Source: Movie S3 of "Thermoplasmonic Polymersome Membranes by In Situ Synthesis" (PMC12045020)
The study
The authors make polymer vesicles (polymersomes) about 100 nm wide with gold nanoparticles of about 2 nm in their membranes, designed to absorb green laser light and release heat. They give them to cultured T98G human glioblastoma cells and follow the cells with and without a 514 nm heating laser.

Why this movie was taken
It is the "laser OFF" control. The cells were incubated for 15 min with hybrid (gold-containing) polymersomes (0.4 ppm gold) and a live/dead stain, but the 514 nm laser stayed off; only weak imaging lasers were used. Green is calcein, the "live" label; magenta is BOBO-3, the "dead" label. Single panel, confocal microscope, 20x objective. Scale bar 100 µm. The printed clock runs from 0.0 to 178.8 s; it probably counts nominal cumulative stimulation time (about 3 min) rather than elapsed time, as the methods describe alternating cycles over 90 min.

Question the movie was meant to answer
What happens to the live and dead labels, and to cell shape, over time in cells given hybrid polymersomes without the heating laser?

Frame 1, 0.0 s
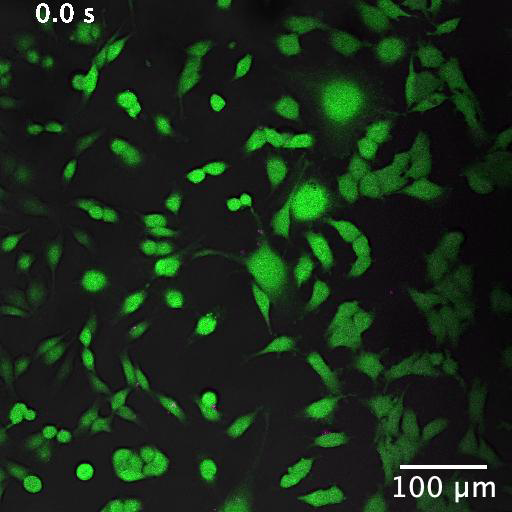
These T98G glioblastoma cells are alive at the start, with working esterases and sealed plasma membranes. Live-stain calcein enters as a non-fluorescent ester; cytosolic esterases cut it into a charged, fluorescent form that only an intact membrane retains. BOBO-3 normally cannot cross that membrane, so it should light up a nucleus only after the membrane fails. The two labels therefore report opposite states of the same barrier. With the heating laser off, the gold in the polymersomes should release little heat, so this control asks whether the particles, dyes and weak imaging light harm cells by themselves.

Almost every cell holds calcein throughout its body, and no nucleus is filled with BOBO-3. The few BOBO-3 specks sit on or beside cells, and are probably DNA-bearing debris or dye bound to surface material. Most cells are anchored, as spindles with thin processes or as flat, cohesive islands. A few very large cells fit the polyploidy known in this line. Rounded cells and touching pairs still retain calcein; some may be dividing or newly divided, others loosely attached. Calcein is dimmer in the flat islands, which may reflect thinner cells, focus or uneven loading, so dimness alone does not indicate leakage. The polymersomes themselves are not labelled here; after 15 min they are probably at the surface or in early endosomes.

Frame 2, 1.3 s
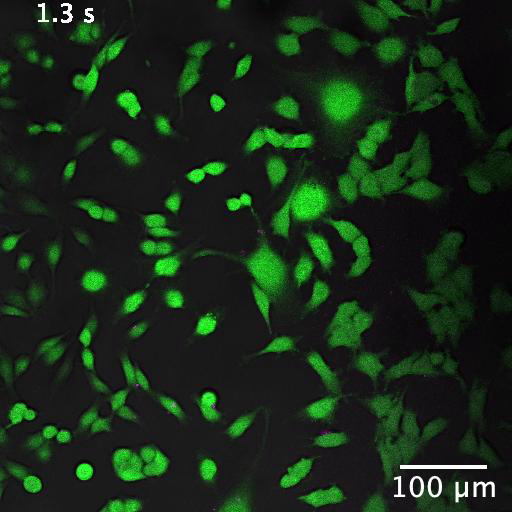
The cells keep their membrane barrier and their attachment through this step: calcein stays in the same cells at about the same level, and no nucleus has taken up BOBO-3. Long processes, including the one reaching out from the very large central cell, have neither retracted nor beaded, and the rounded cells and touching pairs have not blebbed or separated. That is the expected baseline without the heating laser, but one step is too short to exclude slower harm.

Most BOBO-3 specks keep their places on or between the same calcein-filled cells, without spreading into a nuclear shape. This supports the idea of dye bound to surface debris, or perhaps held in vesicles, rather than entry through a failing membrane. One cell near the centre also keeps a cluster of bright calcein puncta along its edge; these are probably vesicles or small surface protrusions, and since its body remains brightly filled, they are not evidence of injury.

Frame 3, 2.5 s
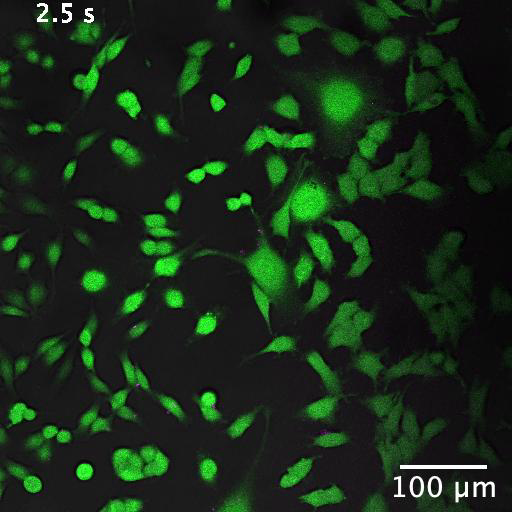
The T98G cells keep their barrier and shape again: calcein stays in the same cells, no nucleus fills with BOBO-3, and processes and cell-cell contacts hold. A membrane that tore would probably lose small, soluble calcein quickly, so its steady retention argues against abrupt rupture. Slow stress that leaves the membrane intact would not show in these labels yet. If the clock counts only nominal stimulation time, each step may cover more real time than it states.

Borders between neighbours in the cohesive island near the very large round cell look crisper, as do small calcein-free spots near that cell's edge. Hints of both were present before, so this probably reflects a slight focus difference rather than cells separating or new vacuoles forming. The spots may be vacuoles or lipid droplets, which exclude a cytosolic dye. The island stays evenly filled with calcein, supporting the view that its dimness is not leakage.

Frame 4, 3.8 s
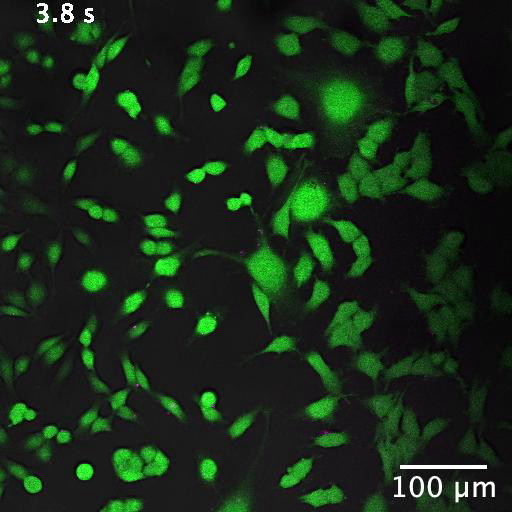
The cells still keep their membrane barrier: calcein is retained across the population, no nucleus fills with BOBO-3, and the long processes and rounded cells hold their form. One local change stands out. A slender cell in the upper-right group now shows a small ring around a calcein-poor centre, with faint BOBO-3 signal at it, where only a hint of a darker spot was visible before. The rest of that cell keeps its calcein, so this is not the pattern of a ruptured cell. It could be debris settled on the surface, or a vacuole or engulfed fragment coming into focus; later frames should show whether BOBO-3 spreads into a nucleus.

Borders and small gaps in the cohesive island are sharper again, while the cells stay together. A focus shift remains likely, but if more real time passes than the clock states, slight edge movement by these living cells could contribute.

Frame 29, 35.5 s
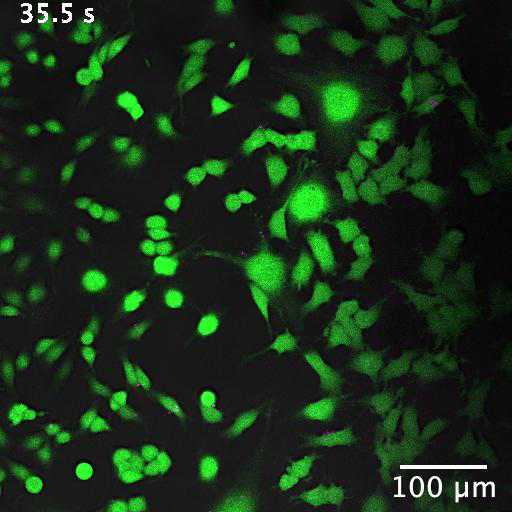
Most T98G cells are spreading behind sealed membranes, while cells in the cohesive island draw apart. Most separable cells and clusters cover more area than at the start, typically about 13% more; a compact cell near the top becomes triangular and the small pair above the large central cell broadens. In the island beside the very large cells, gaps open and outlines grow angular, though cells stay partly joined. The thin link between the pair and the large central cell breaks into faint puncta, probably as a process retracts. Actin protrusion and actomyosin contraction probably drive these opposite changes, so I now favour real edge movement over focus alone. Their extent also suggests more than 32 s of real time.

Calcein persists everywhere and has risen by about a fifth in the left half of the field, while the flat cells on the right are slightly dimmer. The rise probably reflects continued ester cleavage in intact cells; rounding cannot explain it, since these cells are spreading. Mild stress remains possible. In the upper-right slender cell, BOBO-3 has brightened into a compact patch without clearly filling a nucleus. Because calcein remains around it, adherent or engulfed debris still seems likelier than that cell's death.

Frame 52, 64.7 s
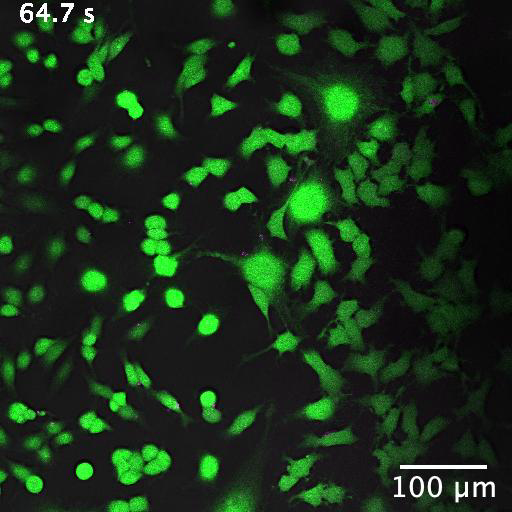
The T98G cells keep remodelling behind intact membranes, with some spreading while others draw in. The small pair above the large central cell has flattened from two rounded lobes into a broader, angular shape with a less distinct boundary, as daughter cells can when they re-adhere after division, though no division was seen. In the islands beside and below the very large cells, gaps have widened, and several cells have ragged, notched edges. Actin-driven protrusion and actomyosin pulling probably act together here; mild stress from dye, light or particles could contribute, and this movie alone cannot separate them.

Calcein still fills nearly every cell body. The upper-right slender cell's BOBO-3 patch has not spread into a nucleus and is no brighter, which strengthens the debris reading. New faint BOBO-3 specks lie along the processes beside the very large round cell, probably dye-binding fragments outside it, since its body stays filled with calcein.

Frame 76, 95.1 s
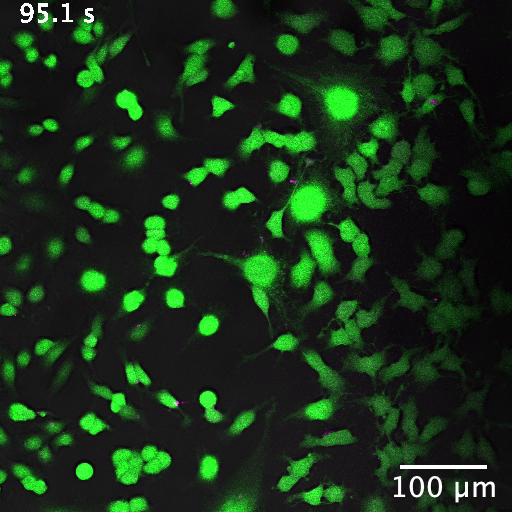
A round T98G cell near the lower-left edge has probably begun to divide: its sphere lengthened and then pinched at the middle within this interval, leaving two lobes of similar size that both hold calcein. An actomyosin ring closing around a mitotic cell would produce this order, although without a chromosome label I cannot prove chromosome segregation. If it is division, cell-cycle progress continues despite particles and dyes, and elongation followed by pinching within about 15 clock seconds implies that much more real time has passed, since human cells need minutes for it.

Elsewhere, retraction now outweighs spreading: about four in ten separable cells or clusters have lost more than 5% of their area since 64.7 s and about one in ten has gained. The angular cell above and beside the very large round cell has rounded up, as has a squarish one near the top. The large central cell has drawn in its body, leaving calcein-bearing puncta, probably on retraction fibres; glioblastoma cells are known to leave such fibres carrying migrasomes (PMC10826056). Weaker adhesion, contractility or mitotic entry could each contribute, so mild stress remains possible.

BOBO-3 has built up at the shortened end of a lower-left spindle, where it also marks a thin trailing strand, while the upper-right slender cell's patch is essentially unchanged. Both bodies keep calcein, so dye on debris or remnants still fits better than membrane failure.

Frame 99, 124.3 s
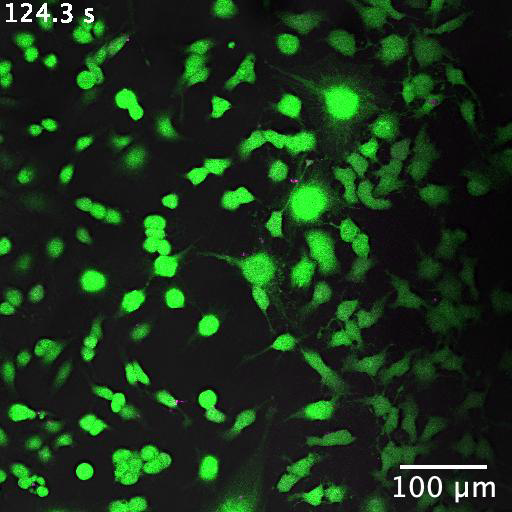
The lower-left division has gone wrong after furrowing: its two lobes moved apart, and several smaller, rounded, calcein-filled lobes then budded between them. A dividing cell can bleb late in cytokinesis, but this many persistent lobes favours strong blebbing or apoptotic fragmentation of a cell that had started to divide. Blebs form where actomyosin pressure pushes membrane away from a weakened cortex. The lobes stay sealed, yet a BOBO-3 spot has appeared in the gap at the former cleavage site and persists. It is probably nucleic acid exposed there, perhaps from a small ruptured fragment. Apoptotic bodies can stay sealed at first, so the live label alone cannot clear this cell.

The wider population still retains calcein, and no nucleus fills with BOBO-3. Slow retraction continues: a third of separable cells or clusters lost more than 5% of their area in this interval and few gained, and ragged cells near the bottom have smoother edges. The upper-left spindle shows a BOBO-3 speck at its tip and, more tellingly, a faint speckled signal through its body that has risen gradually while calcein holds. This is not simply surface debris; slow dye entry, by endocytosis or a minor leak, is possible. The upper-right slender cell's patch is steady, which supports bound or engulfed material there.

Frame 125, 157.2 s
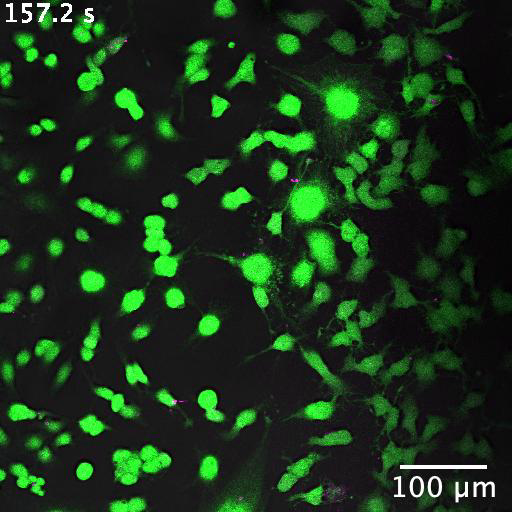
The membrane barrier has now failed outright in one T98G cell, the first clear loss in this control. At the bottom, the right-hand cell of a touching pair kept bright calcein well into this interval, then emptied within about 10 clock seconds, leaving a faint remnant with BOBO-3 just appearing, while its neighbour stays bright. Such an abrupt loss fits membrane rupture and death, with BOBO-3 reaching nucleic acids, although no compact nucleus is resolved.

A joined pair left of the large central cells is probably at an earlier stage: both cells have brightened, then dimmed together by about a third, without clear BOBO-3 or shape collapse. A small leak would release calcein before the larger BOBO-3 entered visibly; a shared cytoplasmic bridge could explain the synchrony. The upper-left spindle differs: its speckled BOBO-3 keeps rising while it still holds most of its starting calcein. That fits slow dye uptake or a minor leak rather than rupture.

Most cells remain sealed, and a lower-left sphere that had stayed round has just begun to lengthen, perhaps entering anaphase. These scattered failures without the heating laser could reflect culture background, dye, imaging light or particles.

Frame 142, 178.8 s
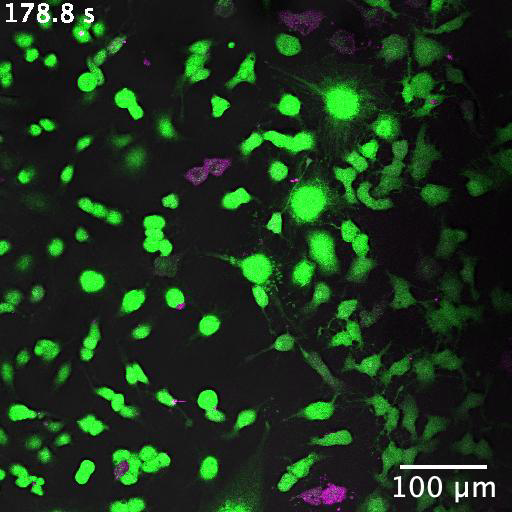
Membrane failure is spreading through a minority of T98G cells: about 15 of roughly 140 cells or small clusters have lost more than half their calcein, nearly all in the last 20 or so clock seconds, and about seven of these also take up BOBO-3. The joined pair left of the large central cells shows the full sequence. Its two cells lost half their calcein within about one clock second of each other, and BOBO-3 rose in both about four clock seconds later, supporting a small leak that widened. BOBO-3 spreads through both bodies, brightest along their margins and junction rather than in a nucleus, so RNA binding in the cytoplasm is probable. The bottom pair's remaining cell has followed its neighbour, and the broad cell at the top, one beside it and one in the lower-left cluster also take up BOBO-3. A bright cell below the central-left stack, another at the top edge and two thin cells near the upper-right group are losing calcein with little or no BOBO-3, probably the same early leak.

These dying cells largely keep their outlines, fitting loss of barrier more than fragmentation. The upper-left spindle still holds calcein despite its speckled BOBO-3. Most cells remain sealed, and the lower-left sphere has lengthened and pinched into two calcein-filled lobes, probably dividing. Without the heating laser, dye, imaging light, particles or culture stress could explain the deaths.

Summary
Live T98G cells cut calcein ester into a charged dye that their intact membranes hold, while BOBO-3 marks cells whose barrier has failed. The first four clock seconds showed nearly universal calcein retention, stable shapes and only BOBO-3 specks. By 35.5 s most cells had spread, typically by about 13% in area, while cohesive islands began to open. From 64.7 s retraction took over: about four in ten cells or clusters shrank by 95.1 s, and a third shrank again by 124.3 s. The large central cell withdrew gradually, leaving thin, fixed calcein-bearing lines and puncta, probably retraction fibres. Actomyosin contraction with weakening adhesion probably drives this.

Calcein meanwhile brightened in many survivors, by about a quarter by 124.3 s. By 157.2 s one bottom cell had failed and a joined pair was leaking calcein; by 178.8 s about 15 of roughly 140 cells or small clusters had lost most of it, and about seven of these contained BOBO-3. One sphere pinched into two lobes over about 25 clock seconds. Human cells take minutes for this, so the reported 90 min fits far better than three minutes.

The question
Without the heating laser, most cells keep calcein and exclude BOBO-3 throughout, but their shapes do not stay constant: they first spread (35.5 s), then retract and round up (95.1 and 124.3 s). A minority lose calcein and gain BOBO-3 late (157.2 and 178.8 s), mostly keeping their outlines.

The movie answers the descriptive question clearly. In the companion movies, most cells given hybrid polymersomes with the laser on lose calcein and fill with BOBO-3, starting earlier, whereas cells given gold-free polymersomes with the laser show almost no BOBO-3-filled cells. Heating therefore adds most of the killing. With one field each, they cannot show whether the few late deaths here come from the particles, dyes, imaging light or culture conditions. That needs particle-free and unimaged controls.

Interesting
First, the joined pair lost calcein together, within about one clock second at the halfway point, before BOBO-3 entered both cells; the bottom pair instead failed about 11 clock seconds apart. The joined pair may be sisters sharing a cytoplasmic bridge, or neighbours coupled by gap junctions or stressed alike. I am confident of the synchrony, unsure of the cause. Photobleaching calcein in one such cell, with or without a junction blocker, would test for exchange.

Second, many surviving cells brightened, and the rise began while they were spreading. Rounding thickens the cell within the optical section but cannot explain that early rise, so I favour continued ester cleavage, with rounding and focus contributing later. Z-stacks with an inert volume dye would separate them.

Third, a lower-left sphere elongated, furrowed by 95.1 s, then budded several calcein-filled lobes by 124.3 s, with a BOBO-3 spot between them that persisted to 178.8 s. This could be apoptosis with mostly sealed fragments, which would make the live label undercount dying cells, or blebbing during a failed division. The furrow came first, so a division that failed and then led to cell death is my moderate preference. A caspase-3 reporter, annexin V and a chromatin label would decide.

